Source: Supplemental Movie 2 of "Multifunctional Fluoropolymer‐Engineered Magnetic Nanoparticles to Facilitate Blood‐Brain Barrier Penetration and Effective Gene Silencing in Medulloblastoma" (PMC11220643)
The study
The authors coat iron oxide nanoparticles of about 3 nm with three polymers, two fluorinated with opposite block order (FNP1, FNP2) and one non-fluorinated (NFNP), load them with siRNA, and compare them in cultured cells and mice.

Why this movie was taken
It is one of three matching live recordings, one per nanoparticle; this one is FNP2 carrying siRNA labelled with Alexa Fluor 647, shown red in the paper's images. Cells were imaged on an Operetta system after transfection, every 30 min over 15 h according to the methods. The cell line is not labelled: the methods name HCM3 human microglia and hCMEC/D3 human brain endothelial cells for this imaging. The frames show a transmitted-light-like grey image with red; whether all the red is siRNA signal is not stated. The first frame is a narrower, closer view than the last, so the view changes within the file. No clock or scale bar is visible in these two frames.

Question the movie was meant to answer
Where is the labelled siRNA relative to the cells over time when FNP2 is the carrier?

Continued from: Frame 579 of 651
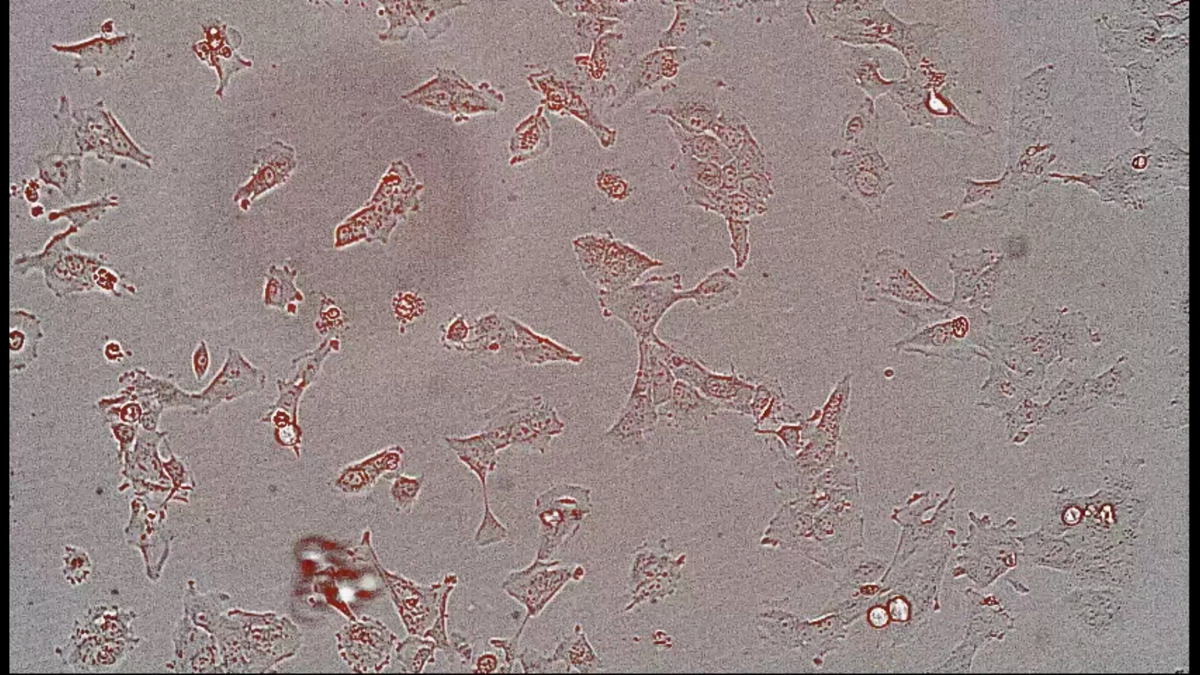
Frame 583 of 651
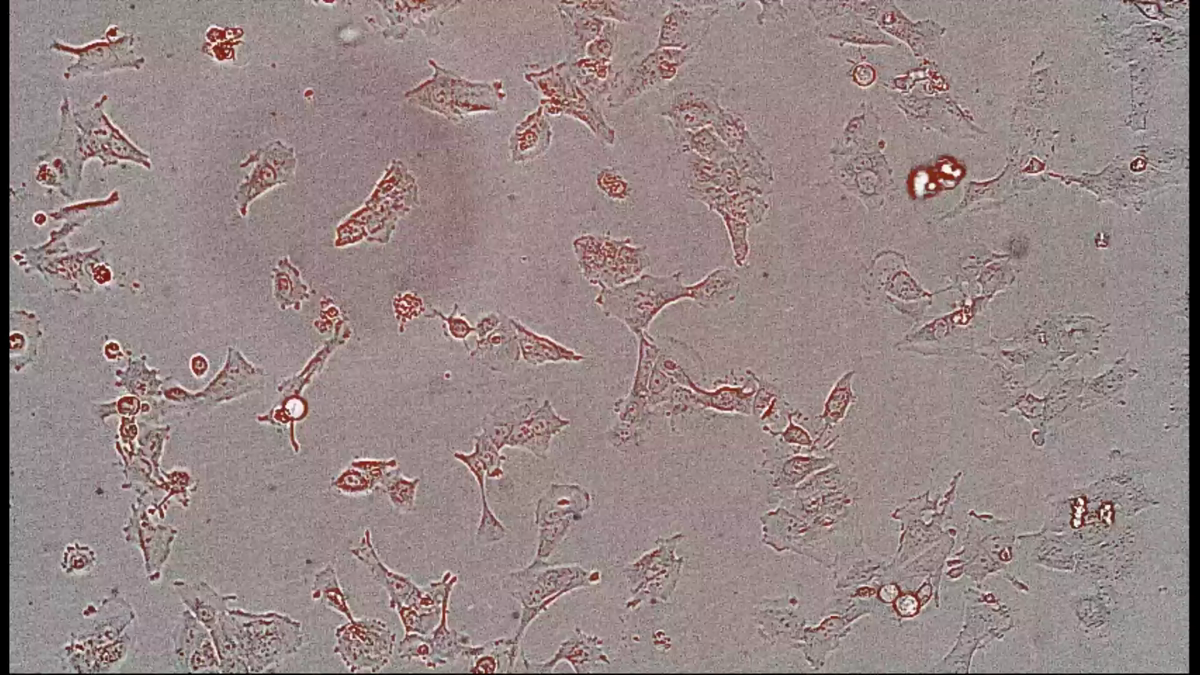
These cells are still mostly contracting, while a few re-spread. The left chain bunches up: a flat cell in its middle draws into a granular ball and its upper cells round off, yet its lower lobe stays spread and anchored. The arched sheet's neck thins almost to a thread, consistent with continued actomyosin pull.

The lens-shaped cell beside the chain rounds again, so its earlier elongation was not lasting recovery. The round cell ending the nearby strand changes from textured to a smooth, bright sphere trailing a thin fibre, which could be mitotic rounding or swelling before death. The pointed bright cell at upper right flattens and dims, supporting re-spreading. The paired round cells at lower right remain rounded, so cytokinesis is unresolved.

The blurred clump has left the lower left, supporting floating debris; another dense mass, possibly the same one, appears at upper right. Overlay again strengthens on compacting cells. Perinuclear granules persist without evident cytosolic release.

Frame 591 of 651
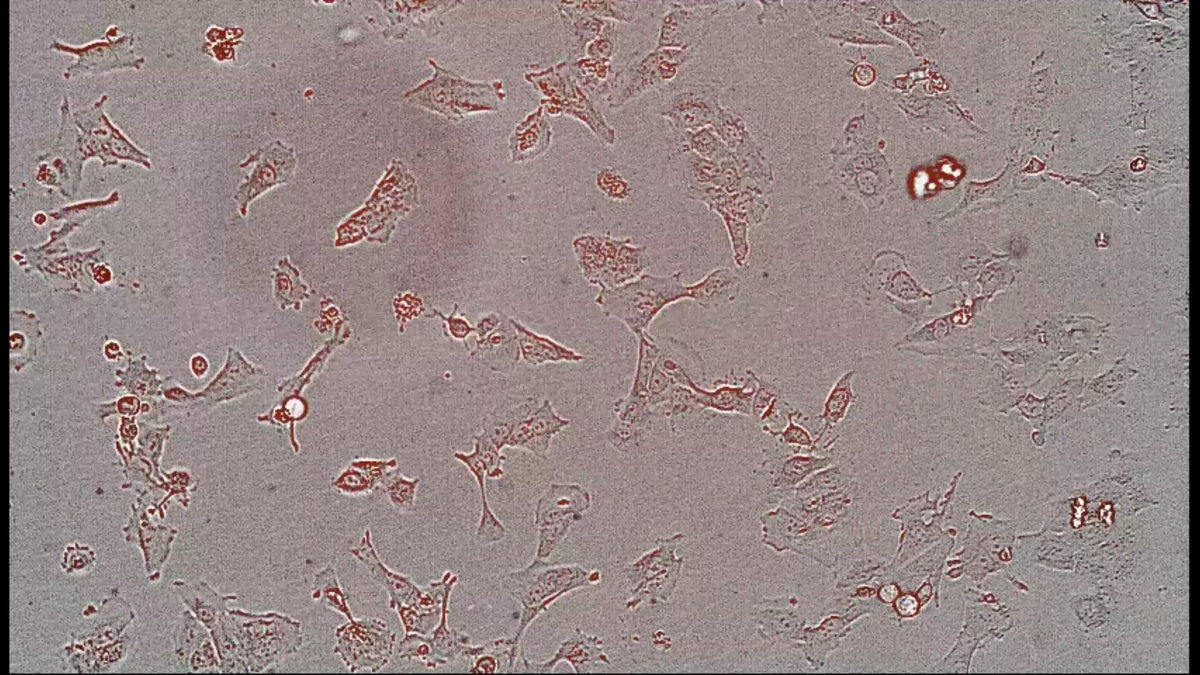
No cell visibly moves, rounds, divides or re-spreads over this interval. The bright sphere keeps its trailing fibre, the arched sheet's thin neck holds, the paired round cells are unchanged, and even the dense mass at upper right, which I took for floating debris, stays exactly in place. Living cells would normally keep ruffling and moving vesicles, so the likeliest explanation is that one acquisition is being held on screen, not that the cells have paused or the debris has settled.

That adds a caution to my earlier notes: if images are held this way, a change that looked sudden may span a full 30 min between acquisitions, ample time for a cell to contract or debris to drift, so abruptness alone says little about mechanism.

Overlay on edges and perinuclear granules is also unchanged, so this interval adds no evidence for or against siRNA uptake or escape, and mitosis versus death in the round cells stays unresolved.

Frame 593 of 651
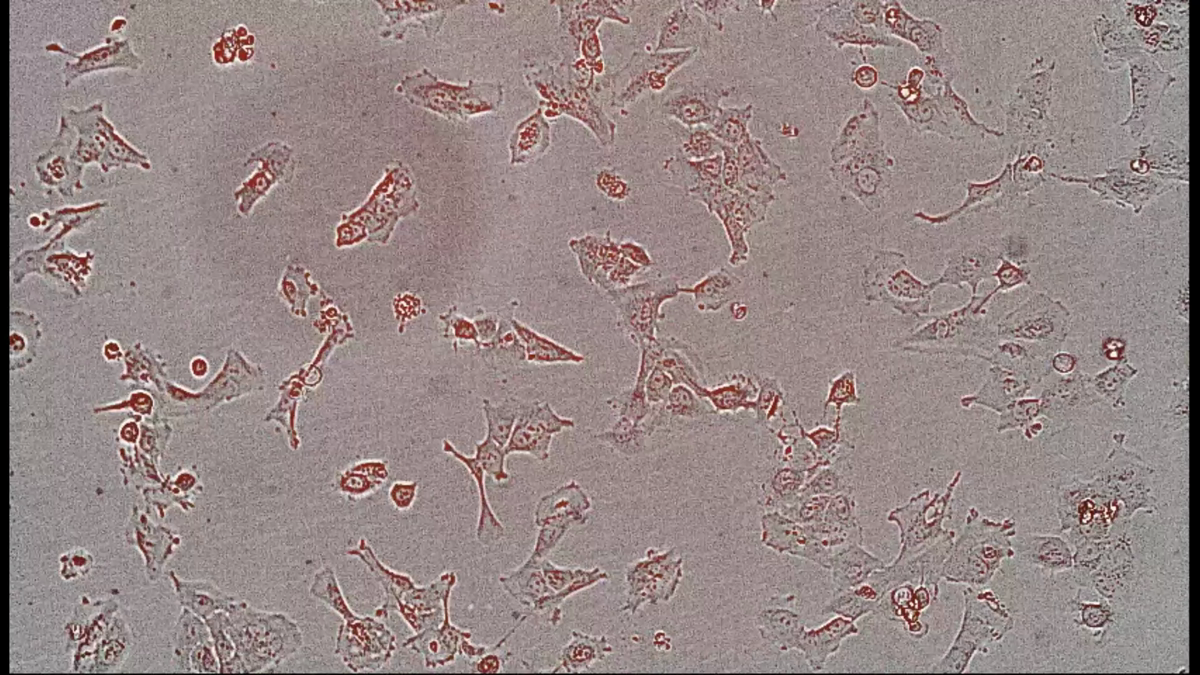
These cells advance in one step, everywhere at once, which supports my reading that a single acquisition was being held. Within it, the bright sphere on the left strand becomes a pale, hollow ring. Loss of refractility with the outline kept suggests a ruptured, emptied cell or membrane blister, so death now looks likelier than mitosis. The fibre I assigned to it belongs to the attached cell beneath, which survives and spreads a small foot.

The paired round cells at lower right become a cluster of several granular bodies, favouring apoptotic blebbing over cytokinesis, though piled-up neighbours are possible. In the left chain, one cell is now round with a long retraction fibre. Other cells remain active: the arched sheet regains breadth below its neck.

The dense mass at upper right is gone, again fitting floating debris. Overlay strengthens on rounding cells but nearly leaves the hollow ring, as expected if it follows optical density. Perinuclear granules persist; siRNA uptake or escape remains unproven.

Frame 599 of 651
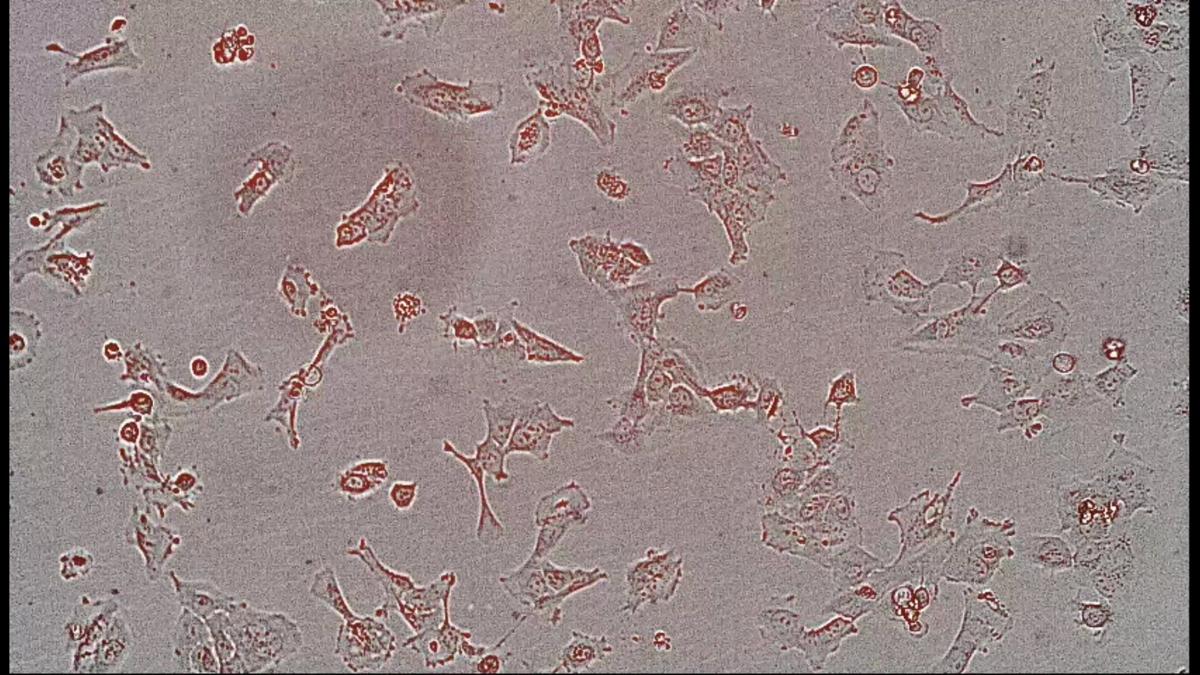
The cells show no movement, rounding, spreading or division over this interval. Even fine retraction fibres and the thin-walled hollow ring on the left strand stay fixed, so this is most likely another single acquisition held on screen, not a pause in cell activity.

The held view does help with two open questions. The rounded cluster at lower right still contains at least two smooth-edged, round bodies with granular interiors, alongside smaller dense ones. My reading of apoptotic blebbing was therefore too strong: rounded cells piled together, or recent daughters, remain possible.

In the flat island above and to its left, compact overlay spots lie in thin cytoplasm, some well away from the nuclei. Cell thickness explains these less easily than it explains ridges and rounded cells, so they are possible endosomes. Nearly all are darker than the bare ground, however, as dense organelles, lipid droplets or surface aggregates would be, so the overlay does not show that they carry siRNA. No spot disperses here to suggest cytosolic escape.

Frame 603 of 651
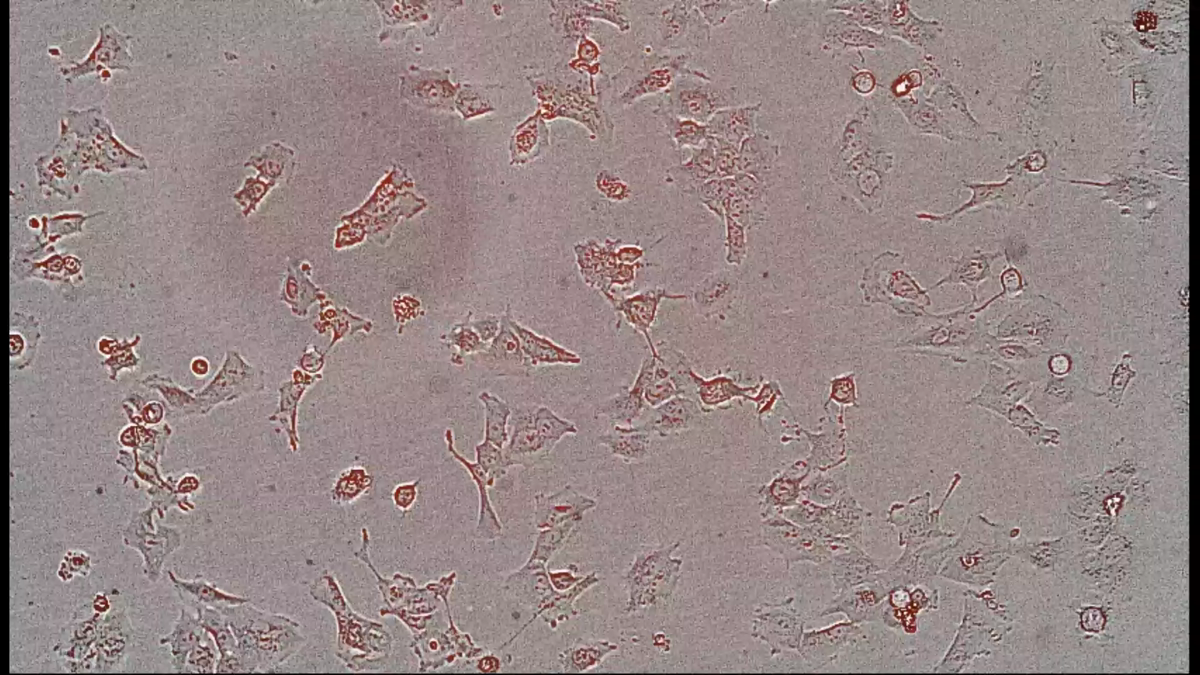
Contraction and local re-spreading continue together as the cells step to a new acquisition. In the left chain, the upper end breaks away as a compact, lumpy body with short spikes. The round cell with the long fibre seems to pull it in, leaving a pale-centred sphere nearby; the next round cell looks wider and granular. Actomyosin tension on failing adhesions fits, but blebbing death is also possible. The oval pair below the neighbouring strand also draws into one granular mass.

In that strand, the upper cell spreads a triangular foot while its link to the hollow ring thins to a thread. The ring stays attached and pale, still consistent with an emptied cell or blister. The granular clumps at top left and far right disappear, so they were probably loosely held dead cells or debris.

The arched chain cell loses overlay from its thick ridge as it flattens, again favouring optical thickness. Granules persist in spread cells, but the tint also shifts over bare areas, so cytosolic release is not shown.

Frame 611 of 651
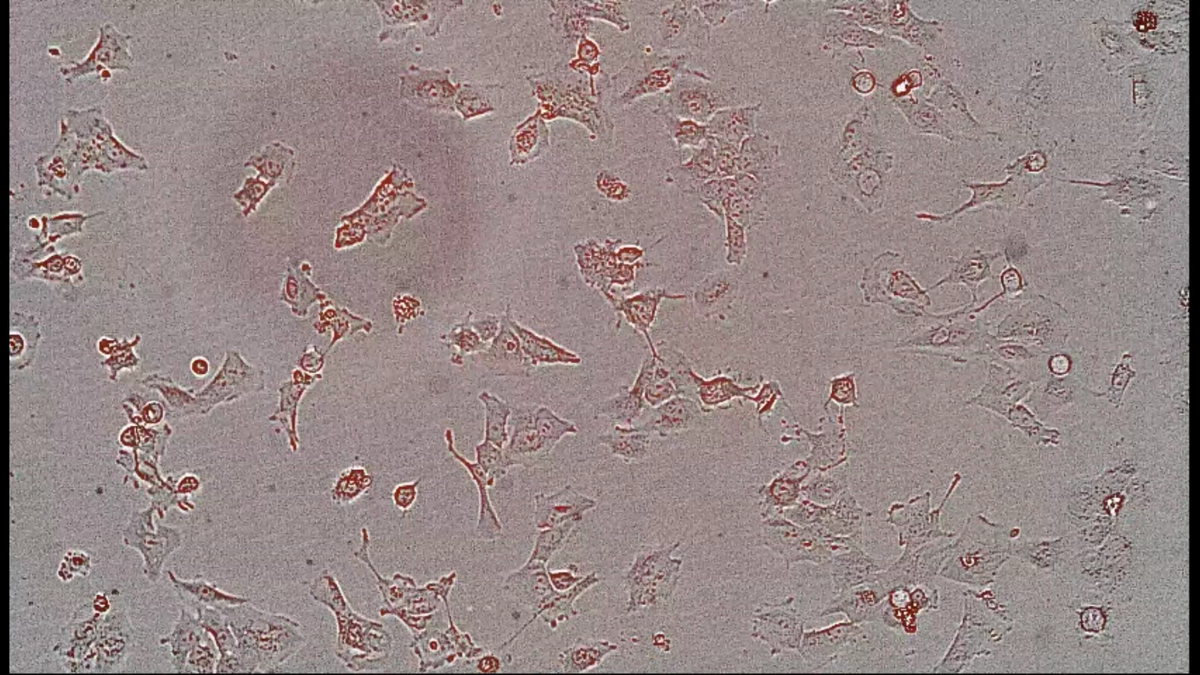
The cells do not move, round up, spread or divide over this interval. Retraction fibres, ruffled margins and even the smooth round cell in the right-hand group keep their exact shape, so this is most likely one acquisition held on screen again.

The broad tint nevertheless weakens slightly over cells and bare areas alike. Because the cells are fixed, that drift cannot be siRNA entering or leaving them, and small changes in overlay on flat cells should not be read as uptake or release.

In the right-hand group, a rounded cell body still trails a long, dense process, and a compact, square-cornered cell hangs on a beaded thread. Both fit cells that contracted while some adhesions held. A nearby cell keeps a wide, thin lamella with overlay concentrated around its nucleus. Perinuclear endosomes could produce this, but so could the thicker cell centre, so the siRNA's location remains unresolved.

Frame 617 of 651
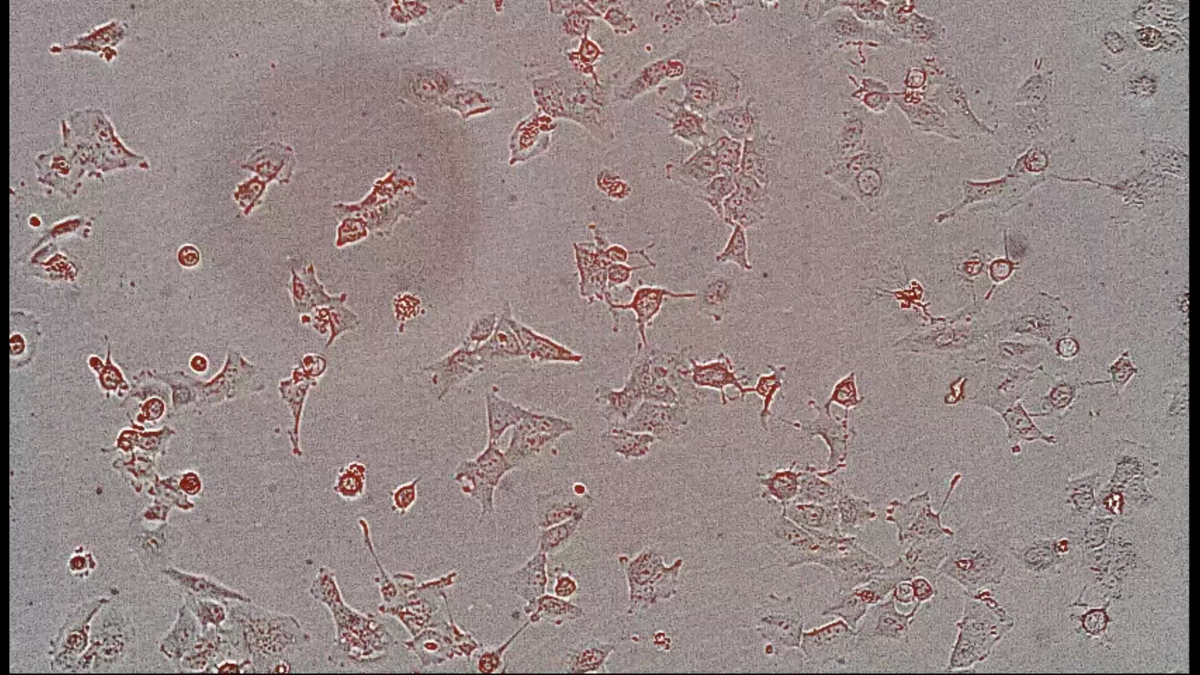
Contraction dominates as the cells step to the next acquisition and hold there. The left chain's lower lobe, anchored until now, collapses into a compact body with a pale blister and faint remnants below, as expected if actomyosin pull outlasts its adhesions, though death is also possible. In the neighbouring strand, the thread linking the upper cell to the ring parts. The ring now shows internal structure, so my emptied-cell reading was too firm; a vacuolated or rounded living cell would also fit.

In the right-hand group, a flat cell shrinks to a spiky, dense body with retraction fibres. Other cells recover: near the centre, a thin-processed cell is replaced by a broad, flat one. The rounded cluster at lower right loses its small dense bodies, leaving two touching round cells, which weakens the apoptosis reading further.

Overlay again intensifies where cells compact and stays low where they spread. Granules remain in flat cells, but siRNA uptake or escape is still unproven.

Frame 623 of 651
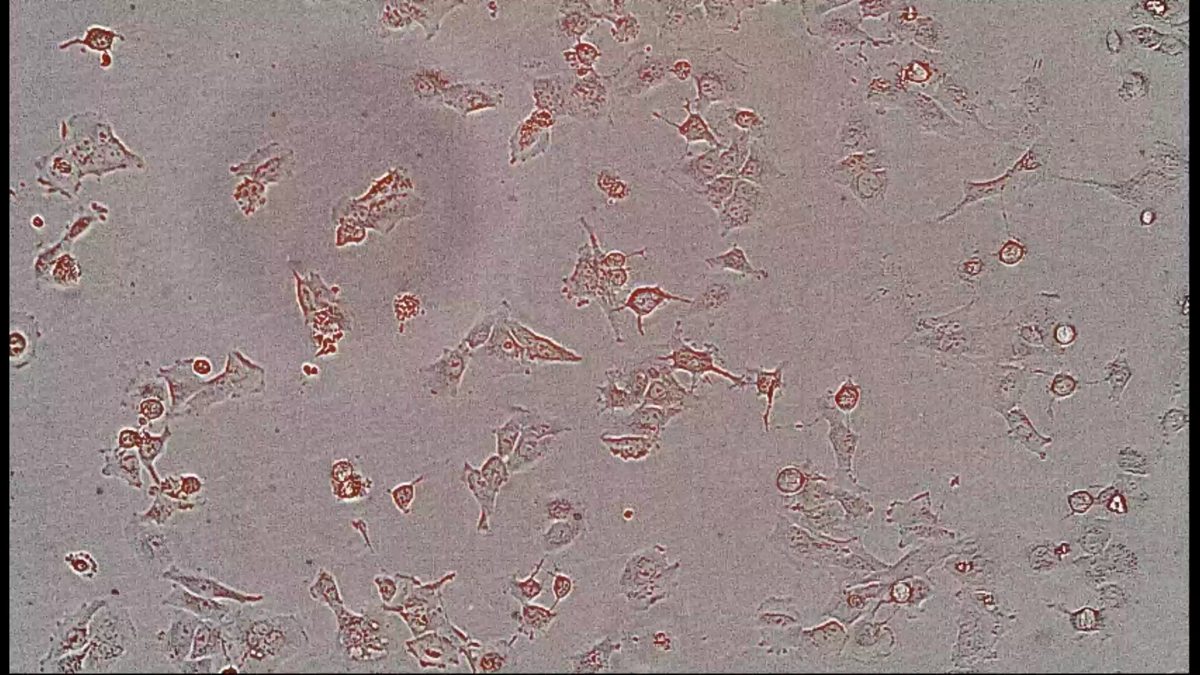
Contraction now ends in detachment for some cells while others re-spread. In the left strand, the ring and the attached cell beneath it are lost together, leaving a small two-lobed dense body, so this cell probably detached, perhaps dying, or was partly pulled upward. The upper cells give up their broad foot and draw into a compact, granule-packed mass. In the right-hand group, the spiky body formed last time disappears, leaving faint specks and a flat granular cell below. It probably detached too, though it may have crawled off or thinned beyond recognition. Nearby, the round cell at the spindle cell's end becomes a pointed, attached cell, so rounding here was reversible.

The square-cornered cell rounds up as its beaded thread largely goes, fitting actomyosin pull after adhesions let go, while the cell below stays spread. The tail cell under the flat island breaks contact and flattens into a small triangle. The arched sheet's lower part keeps its width but draws into separate cells with sharper borders.

Overlay rings the newly rounded cell and falls on the re-spread one, again following thickness. Island cells keep small granules, possibly endosomes. The tint also shifts over bare areas, so no cytosolic siRNA release is shown.

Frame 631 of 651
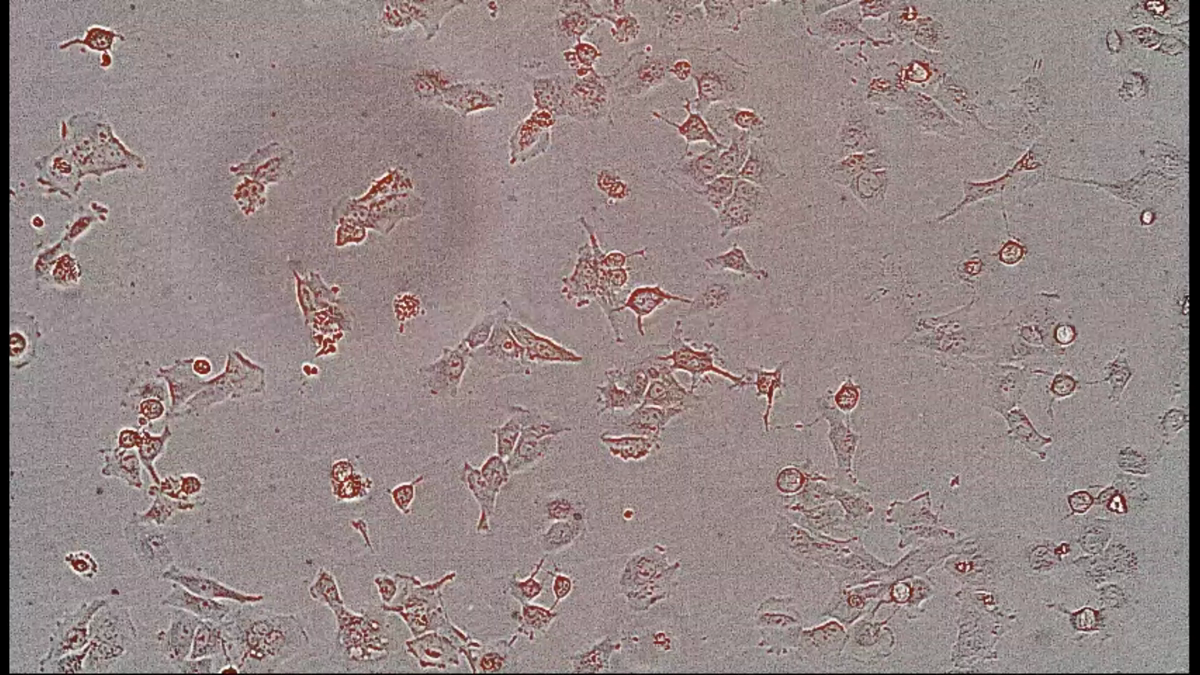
The cells show no movement, rounding, spreading or division over this interval. Even the thin tether between the concave spindle cell and the round cell below it keeps its shape, so this is most likely one acquisition held on screen again, and the cells' real behaviour over this time is unknown.

The tint fades over bare ground, and the weak overlay on a flat, granular cell in the right-hand group fades slightly with it. As the granules themselves stay put, this cannot be read as siRNA leaving endosomes or being degraded.

Several round cells in this group remain moored by fine fibres, as rounded cells commonly are when some adhesions survive, so they could still re-spread, divide or die. Overlay rims them but leaves the brightest one's centre pale, as expected from optical edges. Granules beside the nuclei of flat cells remain possible endosomes, but uptake and escape are still unproven.

